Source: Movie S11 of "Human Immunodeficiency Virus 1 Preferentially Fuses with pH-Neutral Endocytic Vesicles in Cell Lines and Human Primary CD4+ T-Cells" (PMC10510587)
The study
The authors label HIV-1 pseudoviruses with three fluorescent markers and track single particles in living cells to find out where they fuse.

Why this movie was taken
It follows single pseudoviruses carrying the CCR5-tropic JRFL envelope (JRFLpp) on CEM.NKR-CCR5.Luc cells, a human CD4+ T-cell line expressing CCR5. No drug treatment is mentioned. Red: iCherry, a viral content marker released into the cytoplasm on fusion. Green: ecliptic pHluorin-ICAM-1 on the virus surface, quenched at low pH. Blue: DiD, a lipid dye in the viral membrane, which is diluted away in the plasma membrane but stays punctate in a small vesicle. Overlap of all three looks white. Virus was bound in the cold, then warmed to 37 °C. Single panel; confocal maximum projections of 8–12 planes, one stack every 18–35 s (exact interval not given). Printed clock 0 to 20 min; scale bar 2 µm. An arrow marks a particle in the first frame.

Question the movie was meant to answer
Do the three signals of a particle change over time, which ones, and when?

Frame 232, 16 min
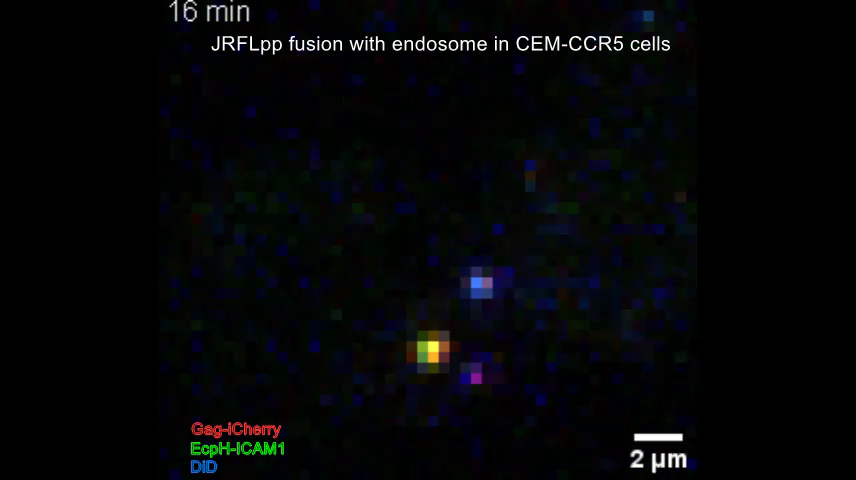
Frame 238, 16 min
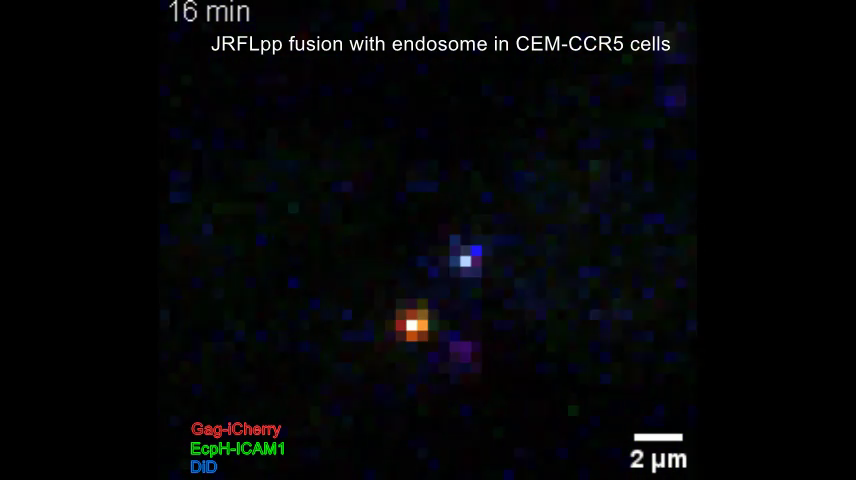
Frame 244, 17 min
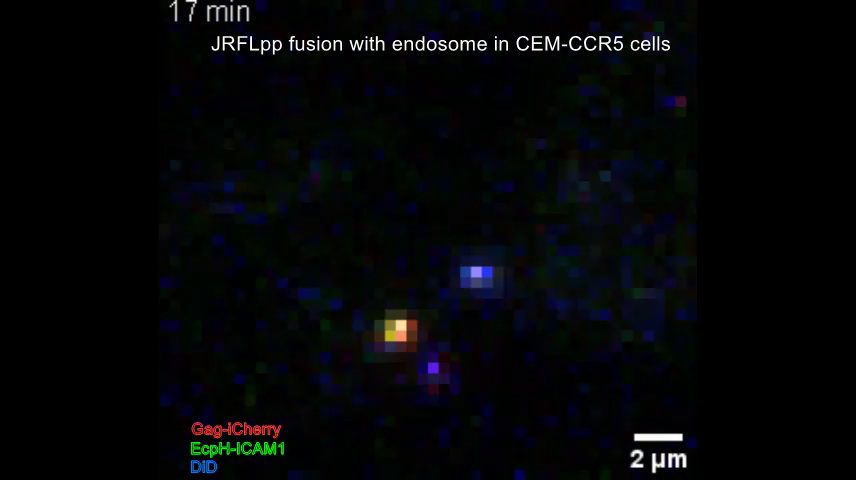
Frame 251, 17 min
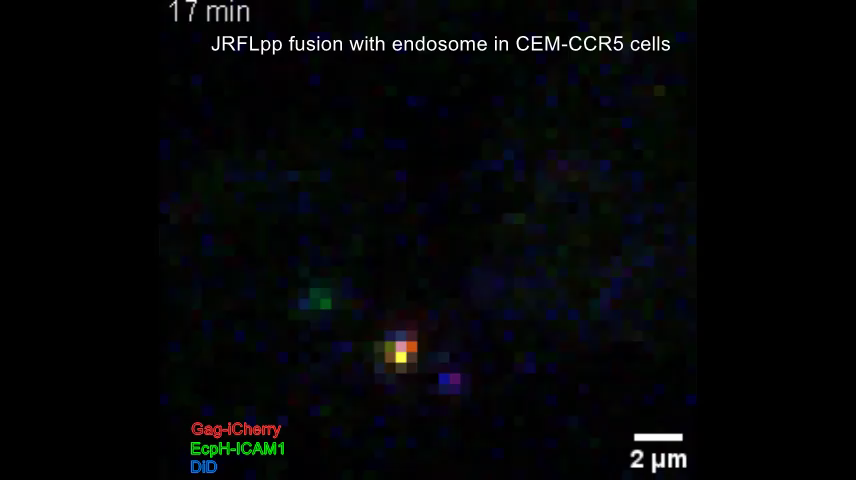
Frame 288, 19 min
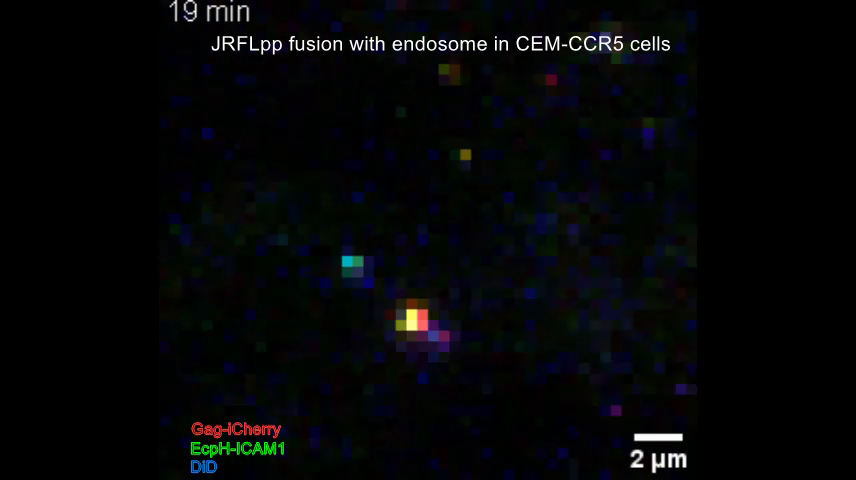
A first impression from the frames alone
Virus loss and candidate arrival fall in the same stack: one fused virus that jumped, or two particles swapped. Seen: in one stack the three-marker virus is gone and a pHluorin-ICAM-1 spot with almost no iCherry appears about 6.7 µm away, over three times the virus's longest earlier step. The new spot is dim and broad at first and becomes compact later. Inference: endosomal fusion plus fast vesicle transport fits. So does a local tilt or axial movement of the cell that takes the virus out of the imaged volume and brings an unrelated particle in. The bright body and neighbour keep their markers, so a global focus jump is unlikely, but a local one remains possible. The whole endosomal-fusion reading rests on this link.

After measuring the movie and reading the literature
Fused HIV particle may be two different particles
In one movie presented as a single HIV particle fusing inside a T cell, the particle vanishes and a different-looking spot appears about 6.7 µm away, and a faint trace at the new place is already there while the original is still intact, so the two may be different particles, although one fast-moving fused virus cannot be ruled out.

The test that would decide this, the raw z-planes around the handover, cannot be run: only projections exist here. What follows concerns one event in one movie.

The movie is offered as one CCR5-tropic pseudovirus fusing in a neutral vesicle: iCherry goes, pHluorin-ICAM-1 and DiD stay. That needs the particle before and after to be the same.

The handover is real. In 47 of 47 stacks to frame 249 the virus is found with all three markers, and none of its 46 steps exceeds 2.1 µm. In the next stack its site is nearly empty in red and green, and an iCherry-poor spot stands about 6.7 µm away. It is neither a splice nor a global focus loss.

Three things favour two particles. First, while the virus is intact, a faint iCherry-free patch already lies within one pixel of the coming spot. No earlier stack of 46 has so strong a joint green and DiD signal in that half of the field, though it is a single stack and green alone would not stand out. Second, the spot has less than half the virus's summed DiD. Third, background haze outlines two bodies, the virus last at one and the spot at the other; at the virus's own rows the gap is shallow, so they may touch. Particles can enter this field in a single stack, and iCherry-poor particles occur in 11 of 11 sampled S12 stacks, but only two isolated ones appeared here before the handover.

One thing speaks strongly the other way. The authors plot a speed surge of 0.2-0.3 µm/s at iCherry loss for a TZM-bl event (Fig. 2A), and its movie, S1, shows a large displacement just after loss. The step here equals about 0.3 µm/s. A virus jumping during a stack could also be projected at both places. Two other endosomal movies, S8 and S9, show no such step, so it is 1 of 3. I put two particles at about 0.58 and one fused virus at about 0.34. Why the virus left, and whether the bodies are two cells, is untested.

Fig. S5A gives two centred crops and a joined trace, with no path or cell outline, so the jump cannot be seen in print. Tracking used projections and visual colour change. An earlier paper of the group warns that loss of both markers cannot be told from detachment (PMC4749635). At most one of 12 CEM-CCR5 events becomes uncertain; the paper's general conclusion is not tested here.

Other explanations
1. One fused virus in a fast vesicle. FOR: 6.7 µm in about 21 s is 0.3 µm/s, matching the 0.2-0.3 µm/s surge in Fig. 2A; S1 shows a similar displacement with a weak iCherry-poor remnant at the old site first, which favours real fusion followed by transport, although S1 could share the same linking problem; pHluorin kept. AGAINST: in S11 the patch at the new place coexists with a virus that still has full iCherry; DiD sum more than halves; no large step in S8 or S9; the spot's red later rises to 88-123, odd after full release. Probability about 0.34.
2. Membrane fusion or total loss at the right body plus an unrelated spot (a form of two particles). FOR: all three signals go; 5x5 DiD 21.8 at the old site against a haze 95th percentile of 18.5. AGAINST: within haze range in the next stacks; the paper's membrane criterion keeps pHluorin. About 0.06.
3. Splice, repeat or global focus jump. AGAINST: other particles and haze persist; stack difference 6.4, within 5.3-6.9. About 0.02.

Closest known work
PMC10510587 (source, opened): same event, reported as endosomal fusion. It plots speed surges at iCherry loss for another event, so a jump at loss is not new; the precursor patch and the identity doubt for S11 are not in what I read.
PMC4749635 (opened, keyword passages): nearest other paper, same group and the same pHluorin-ICAM sensor. It warns that losing membrane and content markers together cannot be told from virus detachment, and used a core-bound marker as a tracking reference. Same kind of hazard; differs in concerning loss in place, not a replacement particle.
PMC3297528, PMC6410169, PMC5707392 (not opened; search openings only): HIV-1 endosomal fusion, an opposing entry view, and tracking localisation error.
What is left as new: pixel evidence that the two halves of this one published trace may be different particles.

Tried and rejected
Splice, repeat or global focus jump as cause: rejected. Haze cross-correlation for a shift unique to the handover: inconclusive, shifts of 1-3 px throughout. Lasting DiD patch at the old site: not above haze after the first stack. Halo of the bright body as source of the spot's late red: matched rings give -3 to 12, so not halo; origin unresolved. S8 as a second swap: an iCherry/DiD spot enters about 4 µm away in the same stack, but the accepted step is ordinary, so not claimed. My earlier draft said 0 of 3 movies show such a jump; S1 was then opened and does show one, so the two-particle probability was lowered from 0.7 to 0.58.

